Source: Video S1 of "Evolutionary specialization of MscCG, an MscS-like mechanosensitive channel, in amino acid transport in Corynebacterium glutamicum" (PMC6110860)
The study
The authors prepare giant spheroplasts of this Gram-positive bacterium, cells enlarged to about 5 µm by growth with ethambutol and ampicillin after lysozyme treatment, with some cell wall left. They use them for patch-clamp recording of channels in the native membrane and for measuring membrane mechanics.

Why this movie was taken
It documents the patching procedure on one of the two kinds of spheroplast, those that look black under phase contrast (the other kind looks white). A glass patch pipette, entering from the right, is used on a single spheroplast; suction can be applied through it, and the aim is an inside-out patch, a piece of membrane at the tip separated from the cell. It is a single greyscale transmitted-light view with no fluorescent marker. The strain is not stated for this movie (probably wild-type ATCC13869). No clock or scale bar is visible in the two frames seen, and the frame interval and playback speed are not stated.

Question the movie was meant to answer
How do a black spheroplast and its membrane behave at the pipette during an attempt to make such a patch?

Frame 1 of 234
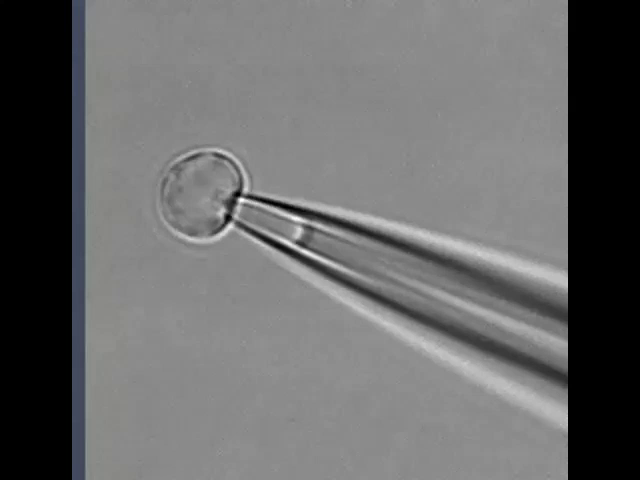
This Corynebacterium glutamicum cell has been freed from its rod shape. Lysozyme cut its peptidoglycan, while ethambutol (which blocks arabinan synthesis) and ampicillin (which blocks peptidoglycan cross-linking) kept it from rebuilding a full envelope, so it grew into a giant, nearly round spheroplast whose plasma membrane is backed by only some remaining wall. That membrane carries mechanosensitive channels, known from other work to include MscCG, in some strains MscCG2, and a MscL-type channel (PMC7835871). They open when membrane tension rises, releasing solutes during osmotic downshock, and MscCG also exports glutamate. Suction through the pipette substitutes for turgor as the source of tension, and the experiment tests whether the membrane can seal to the glass, bear that load and separate from the cell as an inside-out patch.

The spheroplast is already held and partly aspirated. Its body stays round and closed, and a curved boundary spans the pipette bore most of a cell diameter beyond the body's rim, probably the leading cap of a membrane tongue drawn in by suction. The dark, pinched contact lies where the body's rim meets the glass and is probably not the pipette's mouth itself: a faint line about a quarter of a cell diameter further in suggests that the tip lies within the body's outline, indenting or overlapping it. A tongue that long beside a still-round body suggests the envelope deforms readily, perhaps drawing on spare membrane. Close adhesion to the glass is likely, but a gigaohm seal can only be confirmed electrically.

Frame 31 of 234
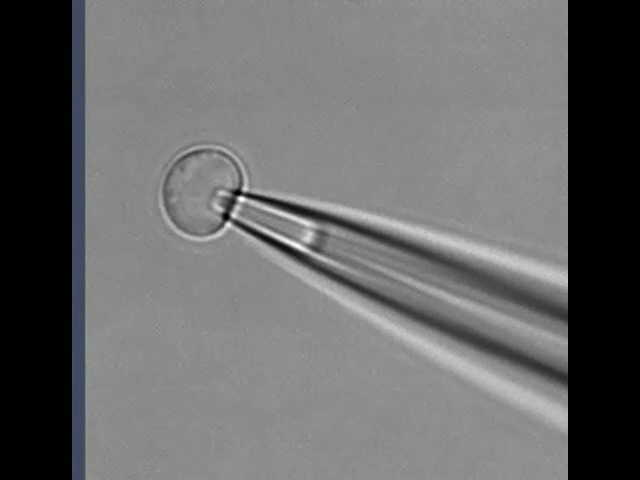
The spheroplast's envelope is creeping further into the pipette: the presumed cap of the tongue has advanced by about an eighth of the tongue's length, counted from where the tip probably lies, while the contact between body and glass holds its place. The movement is gradual, with no jump, and a single cap still spans the bore, so nothing suggests rupture or detachment. The membrane is probably flowing or stretching under suction, held back by residual wall and friction on the glass, although a slow rise in suction would look the same.

A lipid bilayer typically tears after only a few percent of area stretch (PMC8564416), and the whole tongue would need far more than that, which supports the earlier guess of spare membrane. In other work this species' spheroplast membrane was also much softer than that of E. coli (PMC7835871). The body remains closed and almost round; filling so narrow a tongue takes too little volume to shrink it noticeably. The loop now clearer inside the body keeps its place and is about as wide as the pipette's bore, so it probably marks the tip itself, with envelope pressed over it, brought out by sharper focus.

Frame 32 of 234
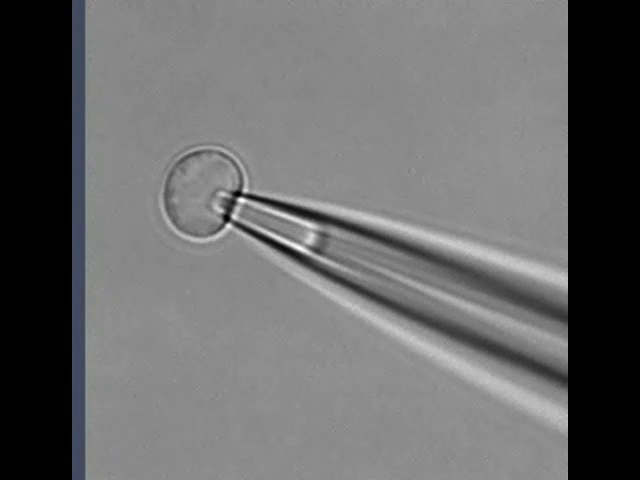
The spheroplast's envelope goes on feeding into the pipette at the same slow pace: across this single step the tongue's cap moves inward by only about 2% of the tongue's length, close to the limit of what can be resolved. The contact with the glass is intact, and the body remains closed and round. The cell and pipette shift together very slightly, too little to say whether the cell was carried by the glass or the view itself moved.

The membrane is therefore neither tearing nor snapping inward at this moment, and the step fits the slow creep described earlier. The tongue still appears continuous with the body, so there is no sign yet of an excised patch, and channel opening cannot be judged from these images.

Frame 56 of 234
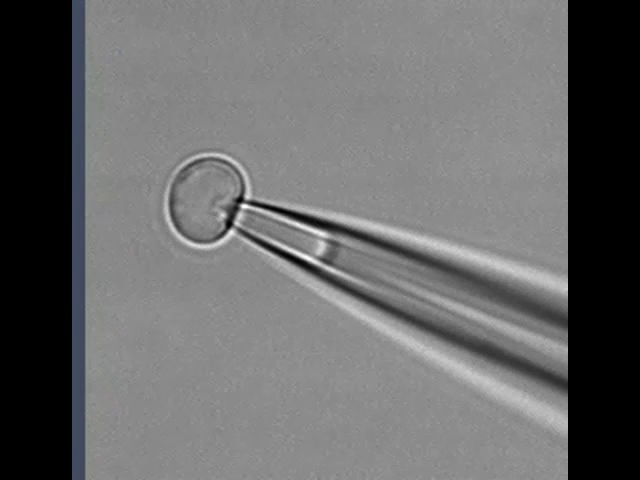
The spheroplast keeps feeding envelope into the pipette. The tongue's cap has advanced by about another eighth of its length, in small steps with no jump, so the slow creep continues; gradually rising suction could still produce it. The contact with the glass holds and the cap remains single, so the patch shows no sign of tearing or excision.

The loop inside the body loses contrast and looks shorter, but its inner end has not moved. This fits the pipette tip lying within the body's outline and going slightly out of focus, as the cell's stronger halo also suggests. It is not a fold that shrinks as membrane is paid out, so where the extra membrane comes from is not visible.

The body looks slightly smaller, by perhaps 4% in diameter, and its far rim has come a few percent of a diameter closer to the tip. The tongue's added volume accounts for much less shrinkage than that, so focus is the likeliest cause of the smaller width. Suction drawing the whole body a little further onto the glass would explain the shifted rim, and loss of water or solutes cannot be excluded.

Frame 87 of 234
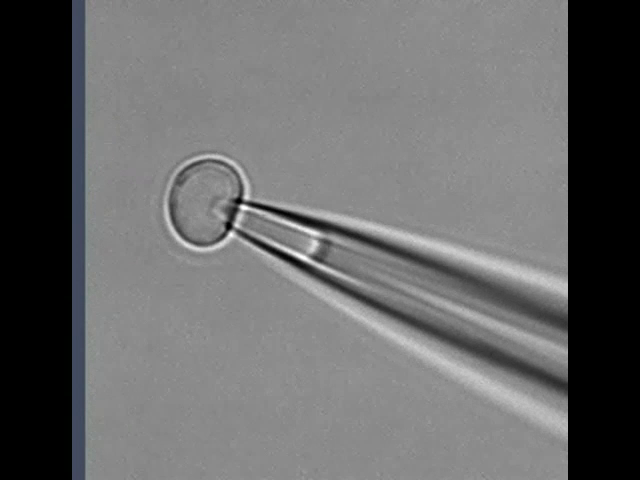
The spheroplast's tongue stops lengthening and slips back toward the body, then begins to turn round again. Its cap first advances slightly, by about 3%, then drops back abruptly in one step at frame 76 and goes on retreating until it has lost about a seventh of the tongue's length by frame 86; by the last frame it has already regained part of this. In the same two abrupt steps the body's rim moves outward from the glass and then back, by roughly 3–6% of a cell diameter, while the tip inside its outline stays put.

The balance of forces has therefore switched. Sudden reversals of tongue and body together fit suction being eased and then restored better than spontaneous recoil: with less pull, membrane tension and the elastic residual wall draw the tongue back and the body springs off the glass a little. Suction is not recorded, though, and a short gap in the recording could sharpen the steps.

Part of the aspirated envelope can thus return, so it is neither wholly plastic nor fixed irreversibly to the glass. The cap looks briefly flatter during the retreat, as a smaller pressure difference would make it. It remains single and the body closed and unchanged in width, as expected from the tiny volume returned. Nothing shows rupture or excision.

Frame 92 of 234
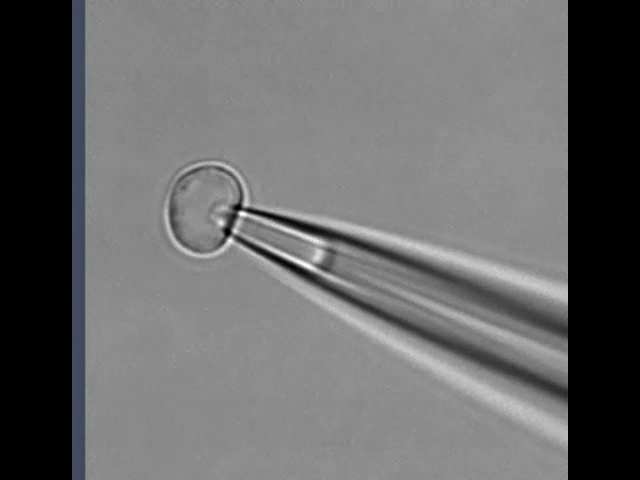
The spheroplast's tongue goes on advancing into the pipette, and has now recovered about two-thirds of the length it lost. Its cap gains about 5% over several small steps. Suction has probably been restored or increased, although delayed membrane flow under steady suction is possible. Movement in both directions, with the contact shifting only slightly, suggests that the envelope can slide or deform along the glass without visibly detaching.

The body keeps its size and its slightly flattened face against the glass, as expected for so small a volume transfer. Cell and pipette shift together, so the spheroplast remains attached, but the plain background cannot show whether the pipette or the view moved.

The loop inside the body becomes clearer without changing place, as the pipette tip within the body's outline would when focus improves. The cap remains single, with no visible tear or excised patch.

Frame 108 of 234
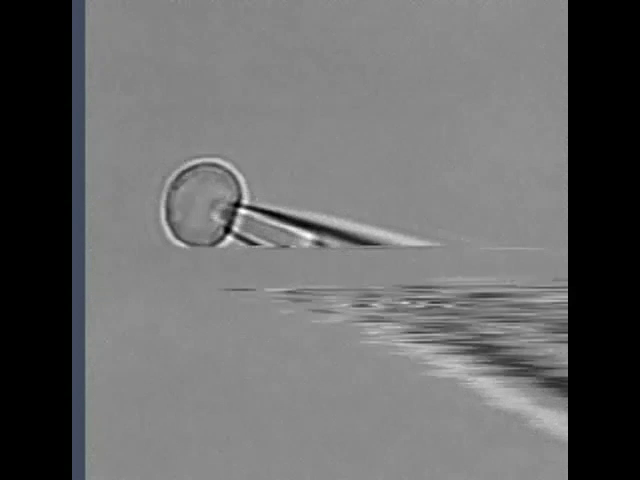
The spheroplast's tongue slips back toward the body a second time. After a last small advance to about frame 94, its cap retreats by roughly an eighth of the tongue's length, quickly at first, and nearly settles by about frame 102; the rim of the body again moves outward on the glass by a few percent of a diameter. This repeats the earlier retreat and strengthens the idea that part of the aspirated envelope moves reversibly along the glass. Eased suction, with membrane tension and residual wall pulling the tongue back, remains the likeliest cause, though spontaneous recoil is not excluded.

The spheroplast and pipette are then probably jolted together. In one frame the outline of the cell and glass ripples line by line, and a second, flattened outline appears well above the cell, as if the cell were briefly thrown there while the picture was being read out; in the current frame the lower part of the pipette is missing from some rows and smeared in others. A sideways electronic slip would not put an outline into rows above the cell, so real vibration, perhaps from tapping the set-up, is the better reading.

The cell has not burst. What remains readable shows the body closed and attached and part of the cap still in the bore, with no evidence of rupture or excision.

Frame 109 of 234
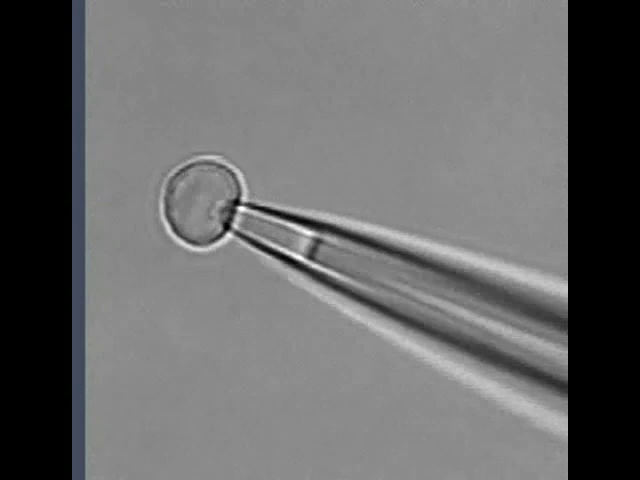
The spheroplast has come through the probable jolt without visible damage. The whole cell can be seen again: its body is closed and keeps nearly its width, the contact with the glass holds, and one complete cap spans the bore at about the depth suggested by the part readable before. The smeared picture was therefore not a burst, and the second retreat ended with the tongue still in the pipette.

The envelope is probably close to a temporary balance between whatever suction remains and the pull of membrane tension and residual wall, although one frame is too short to exclude slow creep. The cap looks nearly flat, which would fit a low pressure difference across it, but its curvature is too poorly resolved to say. The tongue still appears continuous with the body, and the small loop that probably marks the tip persists inside the body's outline, so nothing indicates that a patch has been excised.

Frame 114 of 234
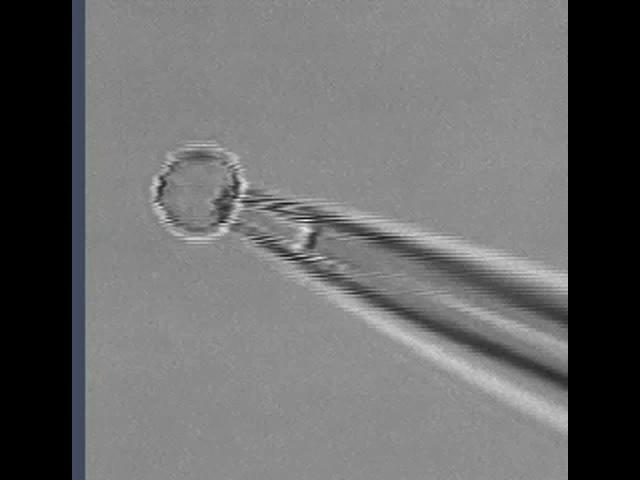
The spheroplast is jolted again and holds. At frame 111 cell, glass and cap are all smeared; in the following frames the body is once more closed, smooth and attached, with one cap spanning the bore at nearly the same depth, so no third advance can be claimed. The tongue probably remains close to the balance between suction, membrane tension and residual wall reached after the second retreat.

The contact between body and glass looks different after the jolt: the loop that marked the tip gives way to a broader dark zone inside the body's rim. The body may have shifted or turned slightly on the glass, an early sign that the attachment is being worked, although a change of focus, suggested by the thicker halo, could do the same.

The ragged outline is not blebbing or tearing of the envelope, because the glass edges are broken up in the same way; the rows swing back and forth smoothly, as vibration recorded line by line would show. The tongue still appears continuous with the body, with no sign of excision.

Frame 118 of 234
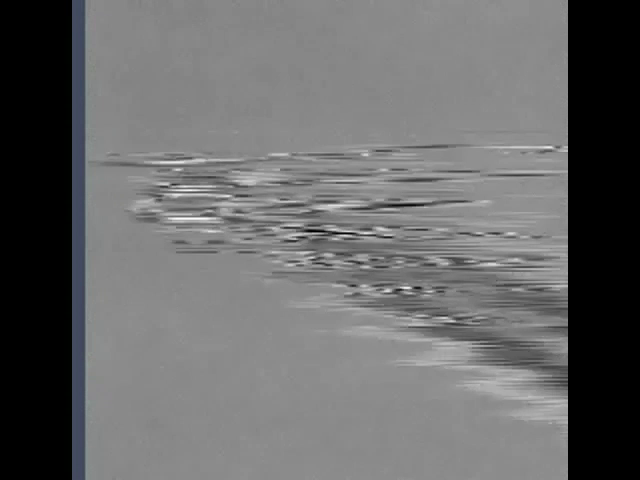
The spheroplast and its tongue are being shaken together with the pipette a third time, probably in an attempt to break off the patch. Between the shakes the cell and tip differ in place by only a few percent of a cell diameter, and the current frame smears both into horizontal streaks while the background stays in place. Repeated jolts of the specimen alone fit tapping of the pipette or its holder, although a fault in the video is not fully excluded.

Through the last readable moment the envelope withstands this handling. The body stays closed, the contact holds, and the cap remains at about the same depth, so adhesion to glass and the continuity between tongue and body, probably reinforced by residual wall, outlast any forces applied so far.

In the current frame neither contact nor cap can be followed. It shows neither excision nor bursting, and the outcome must be judged once the image clears.

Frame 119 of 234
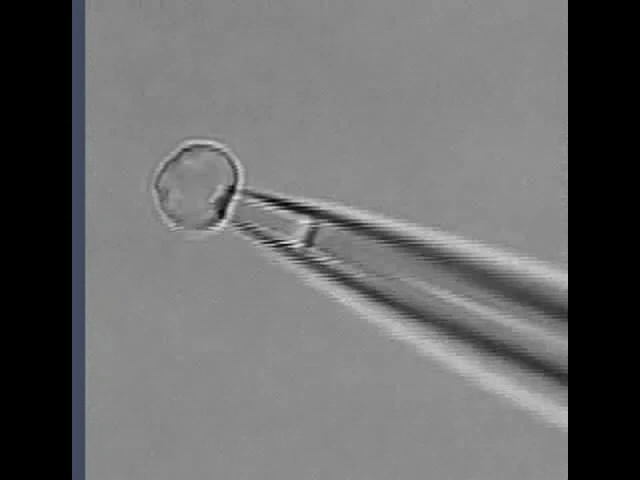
The spheroplast has come through the third shake without visible rupture or excision. Its body is again nearly round and closed against the pipette, and a single cap still spans the bore at about its earlier depth. The adhesion to glass and the envelope, probably stiffened by residual wall, have withstood the load, although its size cannot be judged from the images.

The flattened lower edge of the body is probably residual line-by-line distortion, since the glass edges are also jagged, and not a collapse of the envelope. The dark zone where body meets glass remains broad, and the body's rim can be followed across much of the pipette's end, so continuity between tongue and body cannot be confirmed here. A hidden break is possible, but the body still sits against the glass and has not moved away from a patch.

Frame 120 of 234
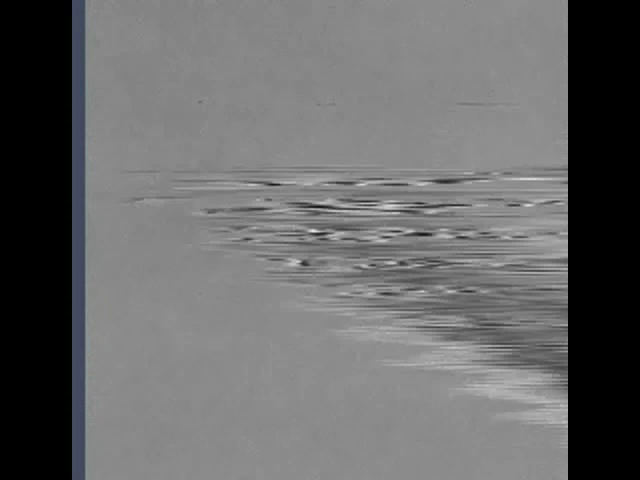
The spheroplast's fate cannot be read here, because cell, contact and tongue cap are all smeared into streaks. The specimen and pipette are probably being jolted once more. The rows where the top of the cell lay are now almost empty, while fine detail recurs in several roughly even bands, some lower than the cell and cap were. A sideways video slip alone would not move detail between rows, so this again favours real vibration, perhaps tapping of the pipette; an electronic fault is still possible.

If so, fluid drag and the cell's inertia would load the neck where body and tongue meet, which could help separate a patch. Nothing shows whether the neck, probably reinforced by residual wall, held. The missing round outline is not evidence of bursting or excision, which must be judged in the next clear view.

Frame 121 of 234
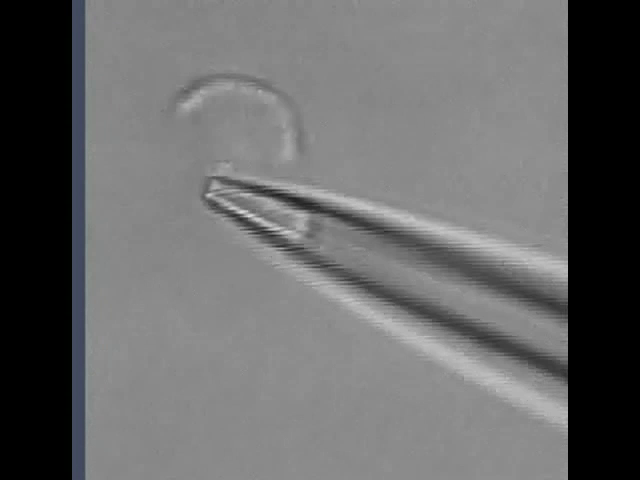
The spheroplast has torn open, leaving its membrane tongue behind in the pipette. Two frames ago its body was nearly round and closed against the glass; now only an open arc remains, its gap facing the tip. The arc spans clearly more than the intact cell did and lies about a cell diameter from where the body sat, toward the pipette's flank, while one cap still spans the bore at about its earlier depth. The break came during or next to the smeared moment, so a jolt probably loaded the envelope until the body failed before adhesion to the glass did.

The pipette tip is now bare. It reaches about a quarter of a cell diameter beyond the place where the body's rim had met the glass, which confirms that the tip had lain within the body's outline.

The torn body keeps its curve instead of visibly resealing into a vesicle, as expected if residual wall stiffens the membrane. Cytoplasm has probably escaped through so wide a gap, although part of the rim could be out of focus.

This is the first good evidence of excision. If the tongue is open at the tip, its cytoplasmic face now meets the bath, making an inside-out patch. A small remnant clings to the tip, however, and the tongue could have resealed there; only recording could show that.

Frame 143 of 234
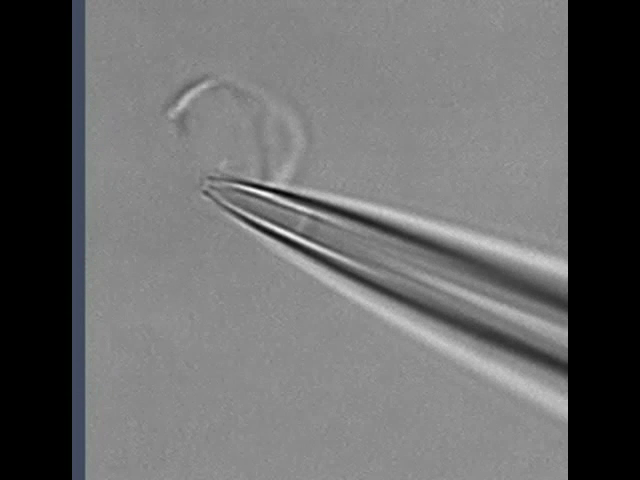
The torn spheroplast persists as a hollow, open shell beside the pipette, while the tongue stays in the bore. As focus passes through it, the single arc resolves into two curved contours, an outer wall and a thinner inner edge, as expected for a cup with a wide opening. The space inside matches the bath, supporting loss of cytoplasm. The shell neither closes into a vesicle nor collapses, which favours residual wall holding the torn membrane in shape; its apparent narrowing and widening follow focus, so active curling cannot be claimed.

The tongue's cap dims and then sharpens again at nearly its earlier depth, so the patch keeps its grip on the glass without creep or recoil, probably because the pressure difference across it is now small.

My earlier note made the body look more separate than it is: one side of the shell meets the pipette's outer flank, close behind the tip. Excision remains likely, but a strand of envelope could still bridge shell and patch.

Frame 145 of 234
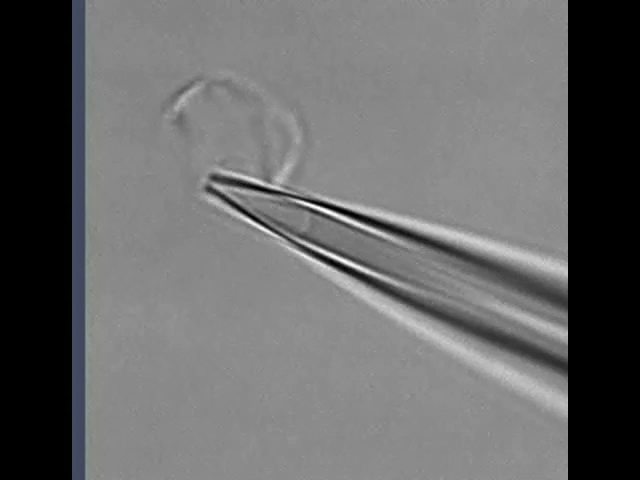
The torn spheroplast and its patch stay essentially as they were. The hollow shell keeps its curve, one side still meets the pipette's flank, and the tongue's cap remains at about the same depth in the bore. The change comes in a single step that alters glass, shell and cap together, so it is a focus shift and not movement of the envelope.

At this focus the cap looks like a shallow arc bulging away from the mouth, as slight suction would make it. The earlier straighter look may have been optical, so I can't infer a new pressure.

The shell's inner edge is fainter, and a weak line may run from its free end toward the tip. Part of the wall may therefore lie out of focus across the gap, making the opening narrower than I described. The small remnant at the mouth also persists, so a connection between shell and patch, or a resealed tongue, remains possible, although excision is still the likelier reading.

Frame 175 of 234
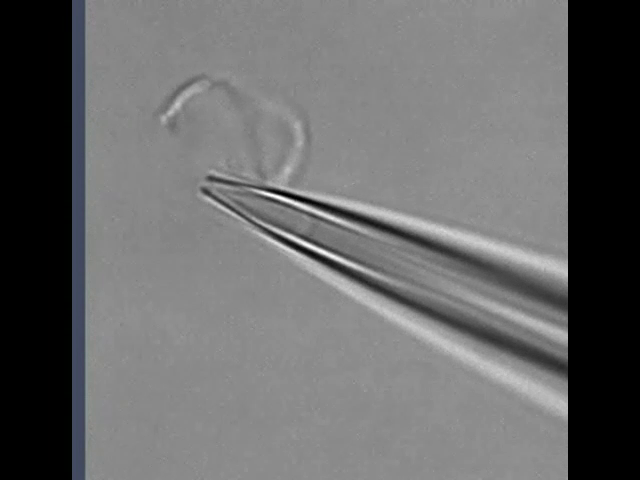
The torn spheroplast has settled into a stable state: a hollow shell outside, still resting against the pipette's flank, and a patch holding inside the bore. The patch's cap becomes fainter with focus but stays within about 5% of its earlier depth, too little to call creep. This suggests a low or steady pressure difference, with adhesion to the glass holding the patch.

The shell neither reseals nor visibly curls further. A fluid bilayer alone would tend to close its exposed edges, so the lasting opening again points to residual wall stiffening the envelope. At this focus, the strip at the free end runs into the inner edge, which crosses the shell to the pipette. This probably marks the rim of an obliquely viewed cup, perhaps with a fold.

The weak line I suspected across the gap is no longer visible, weakening the idea of hidden wall there. The shell's contact with the pipette and faint material near the tip remain, so excision is still likely but not proven.

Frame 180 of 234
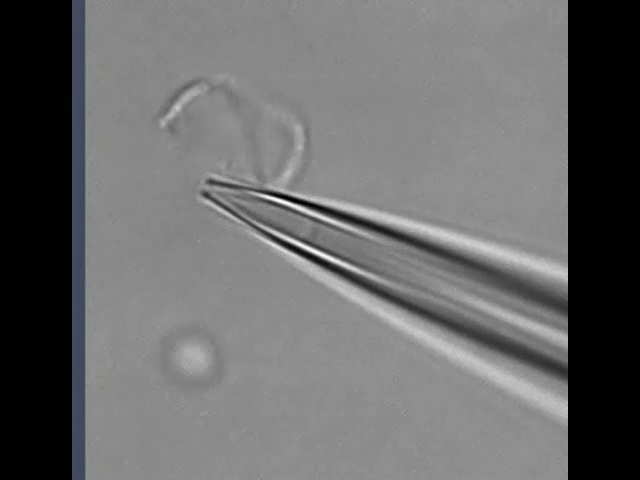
The torn shell stays anchored to the pipette while the surrounding bath or dish probably moves past it. A round, defocused body, possibly another spheroplast, enters the field and crosses about two-thirds of the shell's width within two frames. Its pause in the current frame is only a repeated picture, so it says nothing about how the movement is driven; stage movement and bath flow are both possible. Shell and pipette do not follow it; they make only the same tiny shift together.

The remnant is therefore held by the glass and not by the chamber floor, which strengthens the earlier reading of contact along the flank. Any fluid drag was too weak to peel it off or visibly bend it, again consistent with residual wall stiffening the envelope.

The patch also remains: its cap may sit about 3% further from the tip than before, near the limit of what focus changes allow. Because the shell still clings beside the tip and faint material persists there, this does not settle whether the patch is fully separate.

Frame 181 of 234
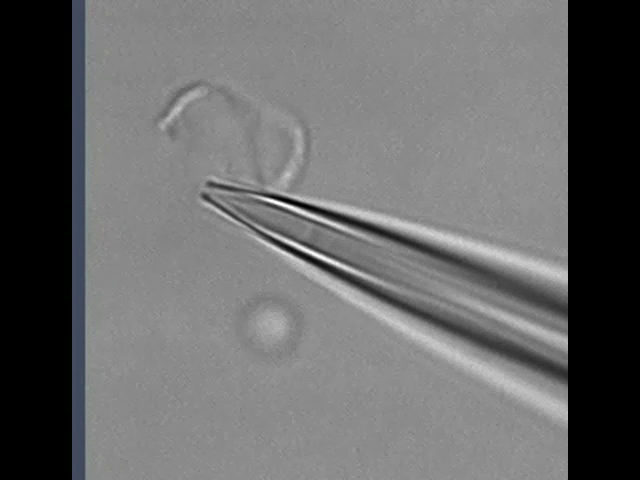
The torn shell and the patch both keep their hold on the glass while the neighbouring round body travels on, covering more than half the shell's width. Because the frame before repeated an older picture, this apparent leap spans two frame intervals, and the pace is similar to or somewhat slower than before, so it gives no evidence of stop-and-go movement; a moved stage and bath flow remain equally possible. Shell and pipette make only the same very small shift, which again shows the remnant travelling with the glass and not with the bath or dish.

The shell's contact with the pipette's flank does not visibly slide, and its opening stays about as wide. One stretch of rim near the free strip becomes fainter, which could be a slight bend under fluid drag, but a small change of focus or tilt is at least as likely. The envelope therefore still behaves as a stiffened sheet, probably because of residual wall.

The patch's cap keeps its depth from the tip, so nothing suggests that the movement disturbed it.

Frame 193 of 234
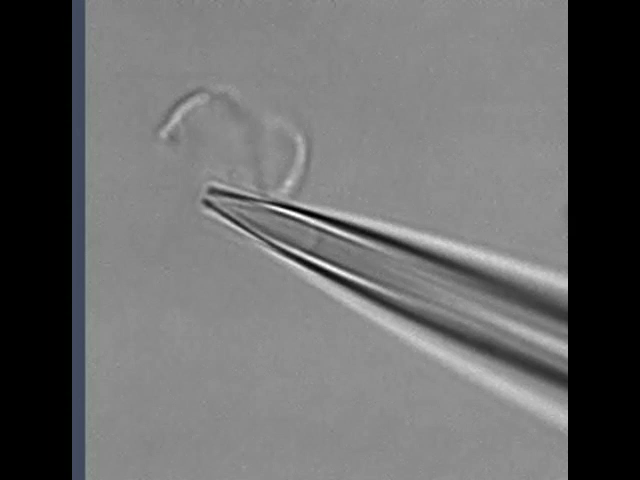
The torn shell and the patch keep their grip on the glass while the surrounding bath or dish goes on moving past. The defocused round body travels on, crosses behind or in front of the pipette along a slightly curved path, and leaves the field. Its faint trace across the bore is an overlap at another depth; it does not enter the pipette or touch the patch. Continuous stage movement and bath flow are both plausible.

The shell keeps its curved opening and its contact with the flank, so any fluid drag was too weak to peel or visibly bend it, as expected of membrane stiffened by residual wall. Its rim and inner edge blur with a focus change.

The patch is probably creeping slowly up the bore: both edges of its cap have moved inward while the tip keeps its place, adding a few percent in this interval and about 6% since before the round body appeared. Mild suction would do this, although changing focus could account for part of it. The patch survives the movement; whether it is fully separate from the shell remains unsettled.

